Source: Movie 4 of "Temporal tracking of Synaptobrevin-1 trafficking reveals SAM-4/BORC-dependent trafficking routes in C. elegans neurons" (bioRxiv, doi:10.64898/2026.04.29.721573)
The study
The authors follow a newly made synaptic vesicle protein, Synaptobrevin-1 (SNB-1), in the touch receptor neurons of living C. elegans. With the RUSH system, SNB-1 is held in the endoplasmic reticulum by a streptavidin hook and released when the worms are fed biotin.

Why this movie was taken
It is one of a set filmed at different times after biotin feeding. It shows the cell body of a PLM neuron in a wild-type, anaesthetised L4 larva (tbIs457; tbIs381). Green is SNB-1::SBP::eGFP; magenta is CTNS-1::mCherry, a lysosomal protein. The caption's heading says 20 min after biotin, but its description says 45 min; 45 min is likelier, as another movie covers 20 min. It is a single small two-colour view, from a spinning disk microscope. The colours were taken one after the other at 3.2 frames per second; playback is 10 frames per second. Scale bar 1 µm. No clock is printed.

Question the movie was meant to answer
How do the SNB-1 and CTNS-1 signals move in the cell body at this time, and what is their relation to each other?

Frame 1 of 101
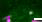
A PLM touch neuron builds synaptic vesicle proteins in its cell body and ships them down its axon on kinesin-3 (UNC-104) carriers. SNB-1, a single-pass membrane SNARE, is inserted into the ER, passes through the Golgi and leaves in post-Golgi carriers. From other work in these neurons, a few of those carriers also hold lysosomal proteins; these "SV-lysosomes" are proposed intermediates from which the adaptor AP-3 and the kinase LRK-1 sort the two apart [PMC11081264]. CTNS-1, the cystine transporter of the lysosomal membrane, marks lysosomes and such mixed compartments. Here biotin has freed SNB-1 from its ER hook, so a synchronised wave can be followed; the test is whether SNB-1 and CTNS-1 travel together or separate.

At about 45 minutes, some SNB-1 has probably already left the ER. Diffuse SNB-1 fills the dome-shaped cell body and outlines it against the darker surroundings; it could be residual ER protein and small unresolved carriers. One compact punctum near the cell margin carries both SNB-1 and CTNS-1 signal, consistent with a shared carrier or a lysosome-related organelle, although one frame cannot exclude two organelles closer than the resolution limit. Two CTNS-1-rich structures cut off by the edge of the view, one with SNB-1 signal beside it and one by the scale bar, are probably lysosomes. Movement cannot yet be judged; because the two channels were taken in turn, a fast carrier's signals would appear offset.

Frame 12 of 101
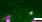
The carrier or organelle holding both SNB-1 and CTNS-1 stays almost in place for about 3.4 s, shifting by well under 0.1 µm with no sustained direction. UNC-104 typically moves cargo at about a micrometre per second or faster, so a motor run would have carried it away. It is probably paused, tethered or confined by crowded cytoplasm, or has not yet engaged a motor. These frames cannot tell which.

Its stillness makes the overlap more informative: with so little movement, the delay between channels should not pull the two signals apart, and they remain together throughout. That favours a shared compartment, though two tightly apposed organelles remain possible. No fission or separation of SNB-1 from CTNS-1 is visible.

The CTNS-1-rich structure also keeps its position, with weak SNB-1 signal persisting along its border. Its patchy hue changes are probably video compression, not protein exchange. No faint SNB-1 spot persists well enough to be followed as a moving carrier.

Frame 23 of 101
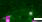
The punctum carrying both SNB-1 and CTNS-1 stays parked for another 3.4 s, making nearly 7 s without a motor run. It jiggles back and forth by less than about 0.1 µm, as expected for an organelle that is tethered or caged by the cytoplasm. Stable anchoring and a long pause between runs still look the same here.

The two signals remain together. Their balance flickers and, if anything, tips slightly toward CTNS-1, so no loss of CTNS-1 from the SNB-1 compartment is detectable; a small change in focus could explain so slight a shift. If AP-3- and LRK-1-dependent separation is acting on this compartment, it is slower than this window or below the resolution limit. No tubule or bud persists, and the faint SNB-1 signal nearby comes and goes too briefly to be called a carrier.

The CTNS-1-rich structure at the edge of the view remains in place and is probably a lysosome. Its straight edges come from compression, so its true outline, and how much SNB-1 touches it, cannot be read.

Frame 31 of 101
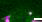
The carrier or organelle bearing both SNB-1 and CTNS-1 remains parked for another 2.5 s, about 9 s in all. It moves only a few hundredths of a micrometre, no more than its earlier jiggle, so no productive motor run is visible. A longer stay slightly favours tethering or confinement over a brief pause between runs, but does not rule out a long pause. Its two signals do not pull apart. The paler look continues a slow, slight rise in the CTNS-1 share while SNB-1 stays about level. A little CTNS-1 could be joining, but a small change in focus that favours one channel would do the same; either way, SNB-1 is not being sorted out.

At the CTNS-1-rich structure, a faint cap with both SNB-1 and CTNS-1 signal stays at the same corner and extends past the straight edges, as expected of a real lysosome or mixed compartment. The shifting CTNS-1 pattern inside follows compression blocks, so it is not evidence of fission or protein exchange.

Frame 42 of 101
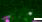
The carrier or organelle bearing both SNB-1 and CTNS-1 is still parked after another 3.4 s, nearly 13 s in all. It wobbles by only a few hundredths of a micrometre around the same spot. No motor run is visible, so tethering or confinement remains the simplest reading, though a motor-bound carrier in a long pause would look the same.

The slightly raised CTNS-1 share is maintained. A tint toward SNB-1 in the last frame is within the frame-to-frame flicker, so it is not evidence of CTNS-1 leaving, and a slight CTNS-1 bias along one edge is too brief and small to count as sorting or fission.

In the last 1–2 s, a dim SNB-1-rich patch with no clear CTNS-1 becomes visible deeper in the cell body than this compartment. It shifts by up to about 0.3 µm as it appears, then holds its place. It could be a slow SNB-1 carrier, a piece of Golgi or an organelle coming into focus. The faint cap with SNB-1 signal persists on the CTNS-1-rich structure, whose internal changes are abrupt and blocky, so they are not secure evidence of remodelling.

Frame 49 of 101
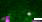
The carrier or organelle bearing both SNB-1 and CTNS-1 stays parked for nearly 2 s more, then at the last moment jumps about 0.2 µm in one 0.3 s interval. This exceeds every earlier jiggle. It may be slipping its confinement or starting a motor run, but a single step cannot exclude a larger wobble or a tug by neighbouring organelles. The compartment stays close to round, so nothing shows it being drawn out into a tubule.

SNB-1 and CTNS-1 shift together, supporting a shared compartment. A faint CTNS-1 bias at the trailing edge could simply reflect the delay between channels, so it is not evidence of sorting.

The dim SNB-1 patch deeper in the cell body persists throughout with little displacement and no clear CTNS-1, so the cell body as a whole has not moved. The patch could be a slow carrier, an out-of-focus organelle or part of the Golgi.

The cap on the CTNS-1-rich structure is fainter here, but its changes follow compression blocks and say little about the organelle.

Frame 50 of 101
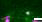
The compartment carrying both SNB-1 and CTNS-1 takes a second step of about 0.2 µm in 0.3 s. It has already turned aside from the CTNS-1-rich structure and now heads roughly parallel to the nearby margin of the cell body, a few tenths of a micrometre inside it. Two consecutive large displacements, after about 15 s of jiggling in place, make the start of a motor-driven run more likely than a larger random wobble. The dim SNB-1 patch nearby stays put, so the cell body or worm has not simply shifted; the compartment is moving relative to its surroundings.

Its average speed, roughly 0.65 µm/s, lies within the 0.5–1.5 µm/s quoted for kinesins [PMC4199485], toward the slow end. UNC-104, dynein or another kinesin could be responsible, since microtubule polarity and the axon's position are not visible here.

SNB-1 and CTNS-1 remain together as it moves, strengthening the case for a shared compartment, though firmly attached organelles remain possible. No separation or budding is visible.

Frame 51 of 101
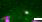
The compartment carrying SNB-1 and CTNS-1 makes a third consecutive step, roughly 0.15 µm in 0.3 s, in nearly the same direction as the second, along the margin of the cell body. That persistence after about 15 s of jiggling strengthens the case for a motor-driven run. The step is smaller than the last (about 0.45 µm/s), so the motor may be working against drag or a remaining tether. Because it passes to one side of the CTNS-1-rich structure, it is probably following a local track, not homing on that organelle.

The compartment looks slightly drawn out along its path. Movement during the exposure would do this, so it need not mean a membrane tubule. SNB-1 and CTNS-1 still move as one, to within about 0.1 µm, with no bud or fragment left behind. The dim SNB-1 patch nearby hardly moves, so whole-cell drift cannot explain the step.

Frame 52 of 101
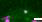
The compartment carrying SNB-1 and CTNS-1 keeps travelling, with a fourth consecutive step of about 0.17 µm in 0.3 s (roughly 0.55 µm/s). That is no slower than the previous step, so the motor has not stalled, and four displacements with a shared forward component are hard to explain by caged jiggling. A slow, motor-driven run along a cytoskeletal track is the best reading, although the motor and track polarity remain unknown.

Its path has been nearly straight since the turn after the first step and continues parallel to the cell margin, passing the CTNS-1-rich structure at a distance. This weakens any idea of delivery to that organelle and fits a single microtubule, perhaps one lying near the cell cortex.

SNB-1 and CTNS-1 stay superimposed, with no bud or trailing fragment; slight dimming is within the flicker. If CTNS-1 had stayed behind it would have been obvious by now, though at this place compression blurs the colour balance, so a partial loss of either protein could be missed. The dim SNB-1 patch barely moves, so there is no sign of shared cell drift.

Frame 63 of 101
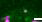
The compartment carrying SNB-1 and CTNS-1 has stopped again. It advances about 0.14 µm in the first 0.6 s, slips back slightly, then holds within a few hundredths of a micrometre for about 2.5 s. In all it has moved about 0.75 µm from its first resting site in just under 2 s, staying near the cell margin. The movement now looks like a short hop between two resting sites: a brief motor engagement that ended in detachment or recapture fits, but so does a tug or release within an elastic tether. Nothing shows it heading for the axon.

After the halt, the compartment dims by about a fifth, mostly in one drop near the end, while staying round. SNB-1 and CTNS-1 fade together. A sudden drop fits a slight change in focus better than bleaching, and the balance between the two proteins is too blurred by compression here to report sorting. They remain superimposed, with no lasting bud, and no fragment is left at the first site.

The dim SNB-1-rich patch deeper in the cell body stays in place, with no sign of transfer to or from the compartment.

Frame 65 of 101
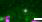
An SNB-1-rich signal with little CTNS-1 appears on the far side of the CTNS-1-rich structure, faint at the edge of the view and then clearly brighter and larger within 0.6 s. A post-Golgi carrier holding SNB-1 without much CTNS-1 could be moving into view or into focus there. If so, it would be a different class of compartment from the mixed one followed so far. Two frames in a region distorted by compression cannot establish that, and its origin is not visible, so it is not evidence of SNB-1 budding from a lysosome.

The compartment carrying both SNB-1 and CTNS-1 stays parked, shifting by only a few hundredths of a micrometre, with its signals still superimposed. It brightens slightly, which bleaching could not do, so its earlier dimming was more likely a focus change or flicker. The dim SNB-1 patch deeper in the cell body persists without travelling.

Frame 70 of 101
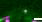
The SNB-1-rich signal beside the CTNS-1-rich structure persists for another 1.6 s at nearly full strength, so it is a real SNB-1 compartment and not a passing flash. It still has little CTNS-1 and slips only slightly toward the edge of the view, so it is not making a visible run there. It could be a post-Golgi carrier, or part of a larger SNB-1-containing organelle such as the Golgi, cut off by the edge.

The faint slanted band with both signals that lies between it and the CTNS-1-rich structure was already there before the SNB-1-rich compartment appeared. The band therefore does not report a new contact, tubule or fusion between the two; it may be part of the lysosome's neighbourhood, blurred by compression.

The compartment carrying both SNB-1 and CTNS-1 stays parked with its signals together, consistent with recapture or tethering after its hop. A faint tail at the end is too brief to count as a bud.

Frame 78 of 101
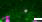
The compartment carrying SNB-1 and CTNS-1 remains at its second resting site for another 2.5 s, about 7 s since the hop ended. It wobbles by only a few hundredths of a micrometre, as before the hop, which fits recapture by a tether or confinement at the new site, though a long motor pause remains possible. It stays compact with both signals superimposed, so there is no sign of fission or of SNB-1 leaving as a separate bud.

Weak SNB-1 signal between this compartment and the dim patch nearby shifts from moment to moment without a traceable path, so it does not show a carrier leaving or arriving. The patch itself stays put.

The SNB-1-rich compartment at the edge of the view keeps its place and strength for most of this time, then at the end weakens and shifts by about a quarter of a micrometre further out of view. It remains poor in CTNS-1, so SNB-1 does occur outside the mixed compartment, as expected once some has been sorted or has left the Golgi by another route. The CTNS-1-rich structure beside it stays in place; compression hides whether the two touch.

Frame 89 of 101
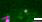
The compartment carrying SNB-1 and CTNS-1 stays at its second resting site for another 3.4 s, more than 10 s since its hop. It wobbles by only a few hundredths of a micrometre, so whatever holds it here works about as well as at the first site. Two long rests separated by one short hop fit a carrier or lysosome-related organelle passed between tethers or gaps in the cytoplasm better than one in sustained transport, though a motor could still be attached and inactive.

Its two signals stay superimposed and no bud forms. It ends slightly dimmer in both, and its colour balance cannot be read well enough here to infer CTNS-1 loss.

The SNB-1-rich compartment at the edge of the view slides out and is lost within about 2 s. Soon afterwards the dim SNB-1 patch, parked since before the hop, fades over about a second, and another appears roughly 0.7 µm away, deeper in the cell body. No path joins them. Because these changes and the dimming fall close together, a small shift of the focal plane may have swapped which SNB-1 compartments are visible; separate carriers moving is the alternative.

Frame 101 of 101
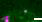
The compartment carrying SNB-1 and CTNS-1 ends the movie still parked at its second resting site, nearly 15 s after its hop. It dims and shifts by about 0.1 µm for a single frame, then returns, with no lasting tubule or bud. Tethering or confinement remains the simplest reading. Both signals end about a quarter weaker than at the end of the hop, while the diffuse SNB-1 of the cell body does not fade, so a gradual loss of focus is likelier than general bleaching; selective loss of either protein cannot be judged.

The new SNB-1-rich patch deeper in the cell body stays in one place, varying in brightness. It could be Golgi, residual ER or a carrier. The second CTNS-1-rich structure, by the scale bar, fades almost completely over these few seconds while the first persists. It has probably moved out of view or out of focus, which again points to a slight change of plane.

Over about 31 s, then, SNB-1 and CTNS-1 rest, hop and rest together. That supports a shared compartment in the cell body, though firmly attached organelles remain possible. Sorting is not seen, but one compartment over half a minute cannot exclude slower AP-3- or LRK-1-dependent separation, or show how common such compartments are.

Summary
In a PLM neuron, newly made SNB-1 passes from the ER through the Golgi into post-Golgi carriers. From other work, a few of these also hold lysosomal proteins and are proposed intermediates, sorted with help from AP-3 and LRK-1 [PMC11081264]. Here biotin had freed SNB-1, probably about 45 min earlier. One compact compartment near the margin of the cell body carries both SNB-1 and CTNS-1. It rests for about 15 s, jiggling by less than 0.1 µm, as if tethered or caged by cytoplasm. Around 15–17 s it hops about 0.75 µm, roughly parallel to the cell margin, in steps no faster than about 0.65 µm/s. It then parks at a second site until about 31 s. A brief motor engagement would explain the hop, but so would release or a tug within an elastic tether. SNB-1 and CTNS-1 stay superimposed throughout, and no lasting bud or tubule forms. Elsewhere, dim SNB-1-rich patches sit still in the cell body, and an SNB-1-rich, CTNS-1-poor compartment is seen for about 7 s at the edge of the view. Two CTNS-1-rich structures at the edge are probably lysosomes; one fades near the end.

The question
In the one compartment that can be followed, SNB-1 and CTNS-1 rest, hop and rest together, supporting a shared carrier or lysosome-related organelle. Frames 1–48 show the first rest, 49–54 the hop and the later frames the second rest. The joint movement, especially in frames 49–52, is stronger evidence than overlap alone, because unattached neighbours should have separated. Firmly attached organelles below the resolution limit remain possible. During the first rest the CTNS-1 share rises slightly; after the hop, compression blurs the balance, so partial sorting could be missed. SNB-1 is not confined to such compartments: the edge signal (frames 64 to about 84) and the dim patches (about 38–86 and 89–101) have little or no clear CTNS-1. The answer is partial: the movie shows co-movement, but not how common it is, where the compartment goes or whether SNB-1 is later sorted out.

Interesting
1. The compartment rests, hops and rests. It may be handed between tethers, or its motor may engage only briefly. Staying in the cell body would suit an SV-lysosome, since those are largely restricted to the cell body and nearby axon [PMC11081264]. I am confident of the hop, not its cause. Label microtubules and image it in *unc-104* and dynein mutants; loss of hops would implicate that motor.

2. SNB-1's eGFP stays visible beside CTNS-1. If the eGFP sits in the lumen, as expected for a C-terminal tag on SNB-1, strong acidity should dim it (its pKa is about 5.9 [PMC4207750]), so the compartment may not be a mature, degradative lysosome. This is a moderate-to-weak inference. Test it with a ratiometric pH sensor, V-ATPase inhibition and late-lysosome markers.

3. No sorting appears over 31 s, so the compartment may be a slow intermediate, a holding site or bound for degradation. Confidence is low from one example. Follow many for minutes in wild type, *lrk-1* and AP-3 mutants, scoring separation, axonal entry and loss of SNB-1.

